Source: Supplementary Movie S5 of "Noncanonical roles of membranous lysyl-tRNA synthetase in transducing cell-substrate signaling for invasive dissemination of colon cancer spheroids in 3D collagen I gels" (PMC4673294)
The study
The authors embed spheroids of human colon cancer cells in 3D collagen I gels (2 mg/ml), film them, and test what lysyl-tRNA synthetase (KRS) and signalling linked to it do in cell behaviour there.

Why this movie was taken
It belongs to a set comparing HCT116 spheroids with different KRS levels. This one should show clone 5-4, stably transfected with shRNA against KRS. Single panel, greyscale transmitted-light-type images, no fluorescent marker. Imaging began 3 h after embedding. The printed clock (day:hour:minute) runs from 00:00 to 001:05:00, about 29 h. The frame interval is stated unclearly ("every minute for 30 min"). Scale bar 40 µm.

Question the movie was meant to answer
How do the spheroids and the cells at their edges behave in the gel over about a day, and do any cells leave?

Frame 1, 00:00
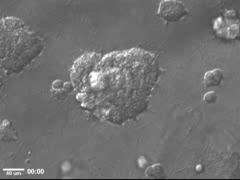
HCT116 colon cancer cells are sitting here as a multicellular spheroid, held together by cell-cell adhesion and enclosed in a collagen I gel that stands in for stromal matrix. To leave, edge cells must grip fibrils through integrins, pull with actomyosin, loosen from their neighbours and squeeze through or digest the mesh. KRS normally charges tRNA with lysine, but other work also places a pool at the plasma membrane, where it stabilises the laminin receptor and promotes migration. If this is clone 5-4, the movie asks whether cells with reduced KRS can still break away; knockdown itself cannot be seen here.

About 3 h after embedding, the central spheroid is still cohesive: its cells are packed so closely that individual borders are hard to follow, and a cleft marks a smaller lobe, perhaps a second aggregate that has joined it. Its margin is already engaging the gel, since short, fine spikes, probably filopodia or retraction fibres, project around much of it, but no strand of cells leads outward. A few rounded, refractile cells on one flank could be loosely attached, dividing or dying. The separate round cells and small clusters nearby were already there at the start, so they are not evidence of escape.

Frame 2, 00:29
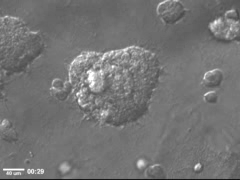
The spheroid is rounding up rather than releasing cells. Over about half an hour, the cleft between the smaller lobe and the main mass fills in to a shallow notch and their boundary blurs. This supports the idea of a second aggregate fusing, probably as cadherin contacts spread across the join and cortical actomyosin tension smooths the surface. The whole mass is not shrinking as it does so: its outline is, if anything, several percent larger, so contacts are probably spreading rather than the tissue being squeezed tighter. A small focus shift could exaggerate both the blurring and the size. The refractile cells on the flank now bulge less and sit flush with the margin, which fits loosely attached cells being drawn in better than cells dying or being shed.

Neighbouring groups also round off: the small clump beside the lobe packs closer together and against it, and the angular cluster above loses its corners. Edge cells still probe the collagen, with fine protrusions now longer along the lower flank near those cells. None has moved its body outward, so cell-cell cohesion still outweighs traction on the matrix; this early, that cannot be credited to low KRS.

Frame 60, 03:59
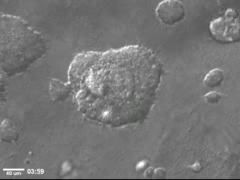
The spheroid is sealing its surface rather than dispersing. Edge cells flatten into a smoother, sharper rim, mostly by about 02:29, and the bumps of individual cells fade. Spheroid width hardly changes, so this looks like stronger junctions and cortical actomyosin tension at the surface, not shrinkage. The notch between the lobes persists, so rounding-up is incomplete. Fine spikes still probe the collagen, but no cell leaves.

The smaller groups compact too: the cluster above becomes a nearly smooth ball. The clump beside the lobe merges into a wedge with pointed outer corners, joined to the spheroid by a narrow neck. It is adhering and pulling on the gel at the same time, not being absorbed as I implied earlier.

Single cells show that motility machinery remains: one small round cell extends a thin process by 01:29, and another becomes spindle-shaped, yet both bodies barely move. Near the lower edge, a rounded body separates into two touching cells by 01:29. At about 35 µm across, with a dent in its outline from the start, it was probably already two cells rounding apart, and not one cell dividing.

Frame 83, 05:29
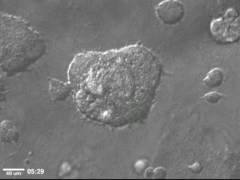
The spheroid has settled into a holding state: its edge cells keep testing the collagen while the body of the tissue stays put. The outline, width and notch barely change, so fusion of the two lobes has stalled. The rim finishes smoothing on the side away from the wedge, where a ragged edge becomes a continuous line. On that same side a short process that has stood at one spot since the start lengthens, mostly by 04:29, from roughly 12 to 20 µm. It is probably an actin-based protrusion gripping fibrils, and its persistence suggests a real attachment, but no cell body follows it. Other short spikes sharpen around the margin, partly perhaps through better focus. Adhesion without enough traction or junction release is the likely limit.

The wedge's corners draw out and the edge between them bows inward, as expected when a contractile group is anchored at a few points. It stays tethered to the spheroid. The spindle cell extends fine processes at both ends yet does not travel, perhaps because opposing pulls balance. Whether reduced KRS contributes needs the control.

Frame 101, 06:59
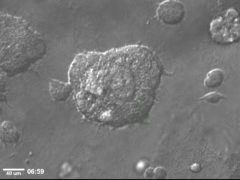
The spheroid remains in its holding state: its cells turn over their protrusions without converting them into movement. The outline, notch and cohesive rim are nearly unchanged. The long process on the side away from the wedge persists, becoming thicker and more curved at about 20 µm, so it is more durable than a passing filopodium. Even so, its base has not drawn out into a leading cell.

Grip is gained and lost elsewhere. The smooth ball above sends out a thin, beaded process of about 20 µm, all of it appearing after 06:29. Because the ball has not moved away, this is probably a new extension rather than a retraction fibre, though a focus shift could have revealed it. Conversely, a small pointed single cell near the lower edge rounds up by about 05:59, probably from lost adhesion or preparation for division. The wedge's lower corner also blunts, suggesting one anchor has slackened. The spindle cell stays stretched in place. No cell has left the spheroid.

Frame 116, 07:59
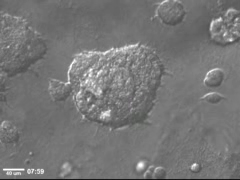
The spheroid remains cohesive, and its edge cells now add long, lasting grips on the collagen. The long process on the side away from the wedge becomes straighter and thinner but is still about 18-20 µm long at 07:59, so this anchor has outlasted many short spikes. Along the lower margin a second fine process, faint at 06:59, reaches roughly 20 µm by 07:59, and the upper and outer rim grows more bristly. These are probably actin protrusions that attach without generating enough pull, or enough junction release, to draw a cell body out. The ball above pulls its beaded process back to about half its length, mostly by 07:29.

Near the lower edge, one of the two touching cells becomes two smaller rounded cells by 07:29, and both keep smooth outlines at 07:59. This is probably a division, since fragmentation would be expected to go on into smaller bodies. The group above the spindle cell smooths into an oval, consistent with compaction, while the spindle cell stays anchored. No cell has left.

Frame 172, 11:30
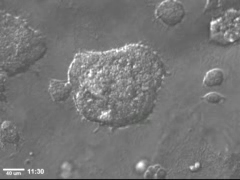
The spheroid resumes smoothing while some of its edge processes become stable, and nothing escapes. The notch between its lobes opens into a broad, shallow curve, mostly by about 09:29, while the spheroid's width barely changes. This fits continued junction spreading and surface tension across the seam. The long process on the side away from the wedge shortens gradually to roughly 10-15 µm by 11:30 but stays at its spot. The lower-margin process peaks near 25 µm about 08:29, then becomes shorter and thicker, and a stouter spike stands beside it. Shortening while thickening could mean the cell is pulling on an attached tip. The wedge stays tethered.

Around it, the refractile cluster flattens into a more angular body, probably by gripping the gel at several points. A ragged cell edge enters the field above it by about 10:00, so cells beyond view can extend or move.

Near the lower edge, the second cell of the pair divides at about 08:29, leaving four smooth, rounded cells by 08:59 that then persist. Proliferation therefore continues. The cell rounded since 05:59 splits into small refractile bodies after 11:00. Five hours rounded is long for a normal mitosis, so delayed division and apoptotic fragmentation both remain possible.

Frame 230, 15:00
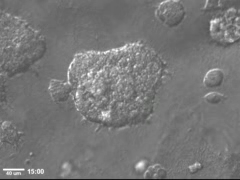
The spheroid keeps pulling at one flank without releasing cells. On the side away from the wedge, its lower edge draws in slightly, by roughly 2-4 µm, while the edge above holds its place and grows a row of fine spikes, appearing by 12:29 and still there at 15:00. Some may be new filopodia, others retraction fibres left as the edge contracts. The thick processes on the lower margin keep their places throughout, so those attachments have now lasted many hours. The shallow notch does not open further, so lobe fusion has stalled again. The wedge stays tethered, with fine lines fanning outward from its neck, possibly folds aligned with tension.

The spindle cell loses grip: its end processes shorten by about 13:30, mainly on the spheroid side, and its body becomes plumper without moving. In contrast, the small cluster below the wedge puts out a thick, pointed process from about 13:00, roughly 10 µm long by 15:00.

The refractile bodies that split after 11:00 spread apart by 11:59, then gather by 12:29 into a compact, angular, duller group. This favours daughter cells adhering over apoptotic fragments, but does not prove it.

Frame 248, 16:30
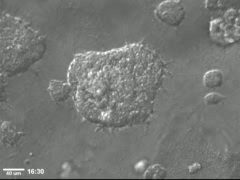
The spheroid puts out a new round of protrusions while its body stays anchored and cohesive. By 16:00, edge cells at the top and along the upper side away from the wedge carry longer, distinct spikes, the longest roughly 15-20 µm and standing where the earlier long process was. The thick processes on the lower margin also look more splayed. The rim behind them holds its position, so these are more likely new actin-based extensions than retraction fibres, although a small focus change may sharpen them. No cell body follows, and the notch and wedge neck persist.

The ball above loses its round outline, tapering to a blunt lower corner, mostly from about 15:30, and the oval body above the spindle cell becomes squarer. Both probably now pull on the gel at discrete sites, so compaction was not their end state. The spindle cell becomes a teardrop, keeping its process away from the spheroid while the opposite end blunts. This asymmetry could precede migration, but the cell has not travelled.

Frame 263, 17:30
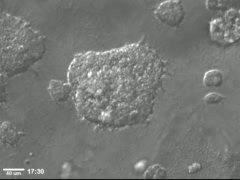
The spheroid keeps exchanging its grips on the collagen without moving its body. At the top, one spike thickens and lengthens to roughly 15 µm, mostly by 17:00, and is still there at 17:30. Meanwhile the longest spikes on the side away from the wedge and along the lower margin become shorter or less distinct. The rim beneath the top spike stays in place, so an actin-driven extension is more likely than a retraction fibre, but no cell body enters it. The notch and wedge neck are unchanged.

The body above the spindle cell stays squarish and, from 17:00, shows two compartments with a cleft on its lower side. It looked bilobed earlier, so this may be two adherent cells whose boundary has become visible again; a binucleate cell or a late division is also possible. Below it, the spindle cell flattens from a teardrop into a more symmetrical lens without travelling, which weakens my suggestion that its asymmetry preceded migration.

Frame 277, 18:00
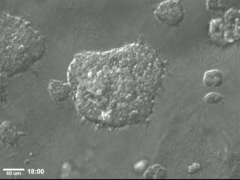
The spheroid's most prominent hold on the collagen becomes indistinct without any cell having used it to leave. The thick spike at the top, sharp at 17:30, is dim and ragged by 18:00, though a faint trace still reaches about as far. Its edge cell may be taking it apart as actin disassembles and adhesions fail, or the spike may have bent or split out of the focal plane; the view does not separate these. The rim beneath stays in place, so it has not become a leading cell. The shallow notch, wedge neck and bristles on the side away from the wedge persist.

Nearby, the two-compartment body stays squarish and its lower cleft deepens a little, with no separation to support division. Its corners probably mark where it grips the gel. The spindle cell blunts slightly toward the spheroid and keeps fine points on the far side, still without travelling.

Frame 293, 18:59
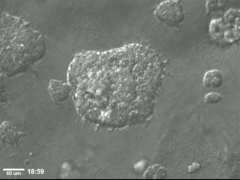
The spheroid stays cohesive while its edge cells renew their probing of the collagen. By 18:59, several thin spikes fan out along the upper shoulder away from the wedge, and a dim, branched trace still stands where the thick spike was, so that site has not been fully abandoned. A process near the lower wedge-side margin looks longer. The rim beneath keeps its position, so these are probably new actin-based extensions and not retraction fibres. Rounded cell outlines become clearer inside the spheroid and in neighbouring clusters together, which points to a focus shift and not loosening junctions; it may also exaggerate the finest spikes.

The ball above extends a short process from its tapered lower corner by 18:29 and keeps it, and the wedge's corners sharpen, consistent with continued pulling at discrete anchors. The spindle cell loses its fine points and becomes a smoother oval without travelling, probably by releasing grip. The two-compartment body's lower cleft becomes less distinct, with no separation, which again gives no support for division. No cell has left.

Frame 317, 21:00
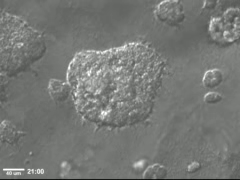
The spheroid stays in its holding state: edge cells renew short-lived grips while junctions keep the tissue together. By 19:59 the top rim carries longer spikes, including a dim V-shaped one at the site of the earlier thick spike, and a thin process reaches out from the lower margin away from the wedge. Both are shorter or indistinct by 21:00, with the rim still in place, so these are again probably actin protrusions that failed to secure traction. In contrast, the thick process on the lower margin nearer the wedge keeps its place, so not every grip is brief. The notch and wedge neck persist, and no cell has left. Internal texture shifts, but a focus change could explain it.

The smaller groups change shape. The ball above becomes more lobed as outlines of its cells emerge, but it keeps its lower corner and short process, so that anchor holds. The squarish body rounds up by 19:59, then shows several clefts meeting near its centre, which suggests three or four adherent cells rather than the two I proposed; these could be older boundaries newly in focus or products of division. The ragged cell at the upper edge of the field draws back mostly by 19:29, so it retracts or moves out of view.

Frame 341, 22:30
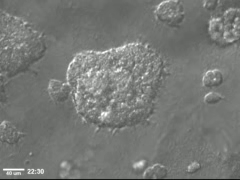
The spheroid stays cohesive and anchored, with edge cells strengthening some attachments but gaining no ground. Along the lower margin, the thick process nearer the wedge, standing since about 08:00, becomes longer again at 22:00, and a stout second one grows at or beside an older spike between 21:30 and 22:00. These are therefore long-lived attachments, probably supported by actin bundles and adhesions on collagen, and not passing filopodia. The rim, shallow notch and wedge neck hold their places, and no cell body enters a process. Inside, the texture shifts without cells clearly changing places.

The former spindle cell regains polarity. Its oval body draws to a point on the side away from the spheroid by 21:30, then carries a fine process of roughly 5-8 µm from 22:00. The body has not travelled, so this is probably renewed actin extension and adhesion, another turn of its grip-and-release cycle.

The neighbouring group keeps its central clefts, supporting several adherent cells over a passing focus effect. A refractile streak where they meet condenses to a bright spot by 21:30, perhaps trapped debris or a small gap between cells; no division is visible.

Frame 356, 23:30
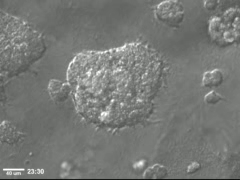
The spheroid makes its longest reach into the collagen so far and spreads a thin fringe on one flank, yet commits no cell body to either. At the lower corner away from the wedge, where a curved process of under 20 µm had come and gone, an edge cell extends a thin process of roughly 30 µm by 23:00 and holds it to 23:30. The rim behind it stays put, so this is probably actin-driven extension, perhaps along a fibril, and not a retraction fibre. Above it, on the same flank, loops of membrane appear outside the dark border of the tissue from 23:00, perhaps ruffles or a thin lamella, and a short bright process broadens at the upper end. The top rim also becomes more bristly. The thick lower-margin processes, notch and wedge neck persist.

The former spindle cell keeps its outer process and, by 23:30, draws up a second point toward the neighbouring group, becoming triangular without travelling. It is probably adding another anchor or contact. That group loses its central refractile spot by 23:00 and again looks two-lobed, with a notch on top. This weakens my count of three or four cells; shifting contacts or focus could explain both appearances.

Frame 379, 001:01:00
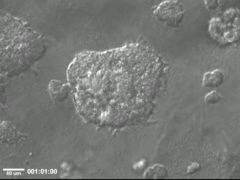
The spheroid begins to give up its long reach at one corner while another hold, higher on the same flank, grows stouter. The process at the lower corner away from the wedge is still present at 001:01:00, but it has shortened steadily to roughly 20 µm and its base has not widened into a leading cell. Its edge cell is probably retracting it as outer adhesions weaken, though the tip may simply have left focus. On the upper flank, by contrast, a bright process thickens and broadens at its base, and the loops below it persist, so this part of the edge is keeping membrane spread on the gel. The upper rim stays bristly, with a spike of roughly 15 µm at the top around 001:00:30. The notch and wedge neck hold, and no cell has left.

The former spindle cell again releases its grip. Its outer process shortens to a blunt point by about 001:00:00 to 001:00:30, and by 001:01:00 the cell is a smooth oval, having also lost the point toward the neighbouring group. That second point therefore did not become a lasting anchor or contact. The neighbouring group stays two-lobed.

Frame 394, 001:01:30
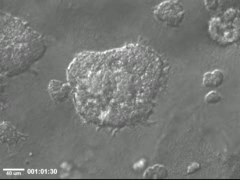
The spheroid stays cohesive and in its holding state, with its edge cells continuing to trade one grip on the collagen for another. The reach at the lower corner away from the wedge becomes shorter and fainter, now roughly 15 µm. Its continuing, stepwise loss favours retraction over a tip that simply left focus, although focus could still contribute. At the top, one fine spike becomes more distinct, about 15 µm long, while the rim beneath stays in place. It is probably another actin-driven extension, and no cell body enters it. The bright process and membrane loops on the upper flank, the splayed process on the lower margin, the notch and the wedge neck all persist.

Inside, the fine texture rearranges without any cell clearly changing neighbours, so organelle movement or small shape changes within packed cells are enough to explain it. The former spindle cell stays a plump oval in place, and no cell has left.

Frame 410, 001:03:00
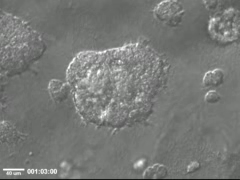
The spheroid loses one reach into the collagen completely while it reinforces others, and it stays cohesive. The process at the lower corner away from the wedge is gone to short bristles by 001:02:00, which makes retraction the likelier explanation than drift out of focus. The fine spike at the top gives way from about 001:02:00 to a hazy, arched fringe roughly 10-15 µm high beside it, perhaps a thin ruffle or bleb out of the focal plane. On the upper flank the bright process remains broad-based and about 15-20 µm long, and the splayed process on the lower margin persists. Notch and wedge neck hold, and no cell has left.

Inside, a curved, cell-sized border sharpens near that lower corner from about 001:02:30 and stays. An oval outline around refractile spots beneath the top rim, faint before, also becomes clearer. These may be cells rounding within the packed tissue, perhaps before division or during death, but a small focus change could expose existing borders; neither shows separation or extrusion. The former spindle cell becomes slightly rounder without travelling, consistent with continued loss of grip.

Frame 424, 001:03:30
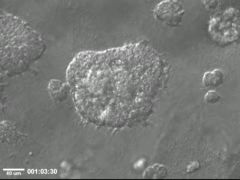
The spheroid stays cohesive, and edge cells on the flank away from the wedge keep thin membrane spread on the gel without following it. The dark border just inside that margin, and the fringe of loops and short spikes outside it, roughly 10 µm wide, have been there since about 23:00 and change only in detail. The outer limit has barely advanced, so this is not invasion. Edge cells may be holding ruffles, blebs or a thin lamella outside the thicker tissue; a focus shift could also sharpen the separation. The broad bright process above the loops, the hazy fringe at the top, the splayed lower process and the wedge neck persist.

Inside, the curved border near the lower corner fades, which weakens my suggestion of a cell rounding for division or death and favours a brief contour or focus change. The oval around the refractile spots remains clear, possibly a vacuole or a cell enclosing debris, with no extrusion. The former spindle cell stays rounded in place, and no cell has left.

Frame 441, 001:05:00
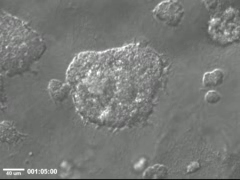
The spheroid ends the day still cohesive, with its edge cells holding and probing the collagen but not invading it. On the flank away from the wedge, the broad bright process draws out a finer tip, reaching about 20 µm, after more than five hours at one site, and a pair of short spikes grows lower on the same flank. The membrane loops between them persist and their outer limit hardly moves. The splayed lower process and wedge neck persist. The curved border inside becomes visible again and the oval beneath the top rim loses its clear outline by 001:04:30, both without extrusion, so passing contours or focal plane are likelier than lasting structures.

Neighbours still change their grip. The ball above draws out a pointed corner by 001:04:30. The two-lobed group loses its inner cleft, though its top notch stays, and a fine process lies at its lower corner toward the spheroid, probably a new anchor.

Across about 29 h, no cell visibly leaves the central spheroid, although protrusive activity continues throughout and some attachments last for hours. That fits a failure to turn grip into traction and junction release, as reduced KRS might cause, but only the control spheroids can test it.

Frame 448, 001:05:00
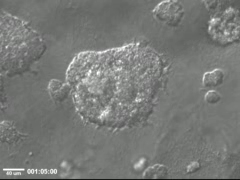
The spheroid and its neighbours show no change here, and the clock stays at 001:05:00, so the movie is most likely holding its last image with no new biological time passing. Even the fine spikes and granular texture inside the cells, which shifted between earlier time points, are the same. This stillness is therefore not evidence that the cells have stopped probing, become fully anchored or died.

The conclusion at about 29 h stands as before: the central spheroid is cohesive, its edge cells still carry protrusions into the collagen, the longest about 20 µm, the wedge remains joined by its neck, and no cell has visibly left. Whether reduced KRS is the reason still depends on the control spheroids.

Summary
The spheroid balances two opposing activities. Cell-cell adhesion and cortical tension probably hold it together, while edge cells extend probably actin-based protrusions into the collagen. Cohesion prevailed throughout. From 00:00 to about 05:29 the cleft between two lobes filled in, refractile flank cells became flush with the margin and the rim smoothed. After 09:29 the notch opened into a shallow curve, but fusion stayed incomplete. Many spikes were brief: the thick top spike was sharp only around 17:00 to 17:30, and the longest reach, about 30 µm at 23:00, was gone by 001:02:00. Others were durable. A flank process stood at one spot from the start past 11:30, one lower-margin process lasted from about 07:00 to 001:02:00, and a broad flank process grew to about 20 µm from 23:00 to the end. Membrane loops spread roughly 10 µm outside that flank from 23:00 and then stopped. None drew out a cell body. The wedge stayed tethered. Nearby cells gripped, rounded up and probably divided (two cells became four between 07:29 and 08:59) without travelling far.

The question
The movie answers the descriptive question clearly for the central spheroid: it stays cohesive, its edge cells protrude, and no cell visibly leaves in about 29 h. Comparing 00:00, 07:59, 18:00 and 001:05:00 shows the persistent mass; 23:30 to 001:02:00 shows a long reach failing. The separate cells were present at the start, so they are not escapees. One focal plane and 30 min steps could miss an exit above or below, and other spheroids are cut by the field edge. Companion files, identified like this one by file order, supply context. The parental spheroid (Movie S1) sends out strands by 12:00 and separate spindle cells by about 18:00, and the myc-KRS spheroid (S6) sheds cells within about 26 h. The other knockdown clones (S2 to S4) stay largely cohesive, though one S2 aggregate puts out stalks late. The present behaviour therefore matches the knockdown group and not S6. This supports lower KRS limiting escape, but each condition is one movie, starting sizes differ and KRS level is not visible.

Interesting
1. Protrusion and even long-lived attachment seem uncoupled from escape. Lower-margin processes persist up to about 19 h, and neighbouring groups hold similar ones, yet no body follows. The persistence is certain, the cause is not. Image paxillin, myosin and fibril displacement at these processes, in knockdown and control spheroids.

2. The former spindle cell is round at 00:00, two-pointed at 07:59 and round at 001:05:00, without net travel or visible division. It can polarise, so traction, adhesion turnover or mesh passage may limit it. I am moderately confident. Vary collagen density or protease activity.

3. Small groups may compact reversibly. The group above the spindle cell is bilobed at 00:00, oval at 07:59, squarish at 18:00 and bilobed again at 001:01:00. Junction tension and matrix grip may alternate, or cells may have divided. Image E-cadherin and a nuclear label in 3D, then inhibit myosin.

4. The spheroid's projected area rises by roughly 15% from 00:29 to 001:05:00, although no strand invades. Growth, flattening, marginal spikes or focus could explain this; confidence is low. Measure volume with a nuclear label and confocal stacks, with a proliferation marker.

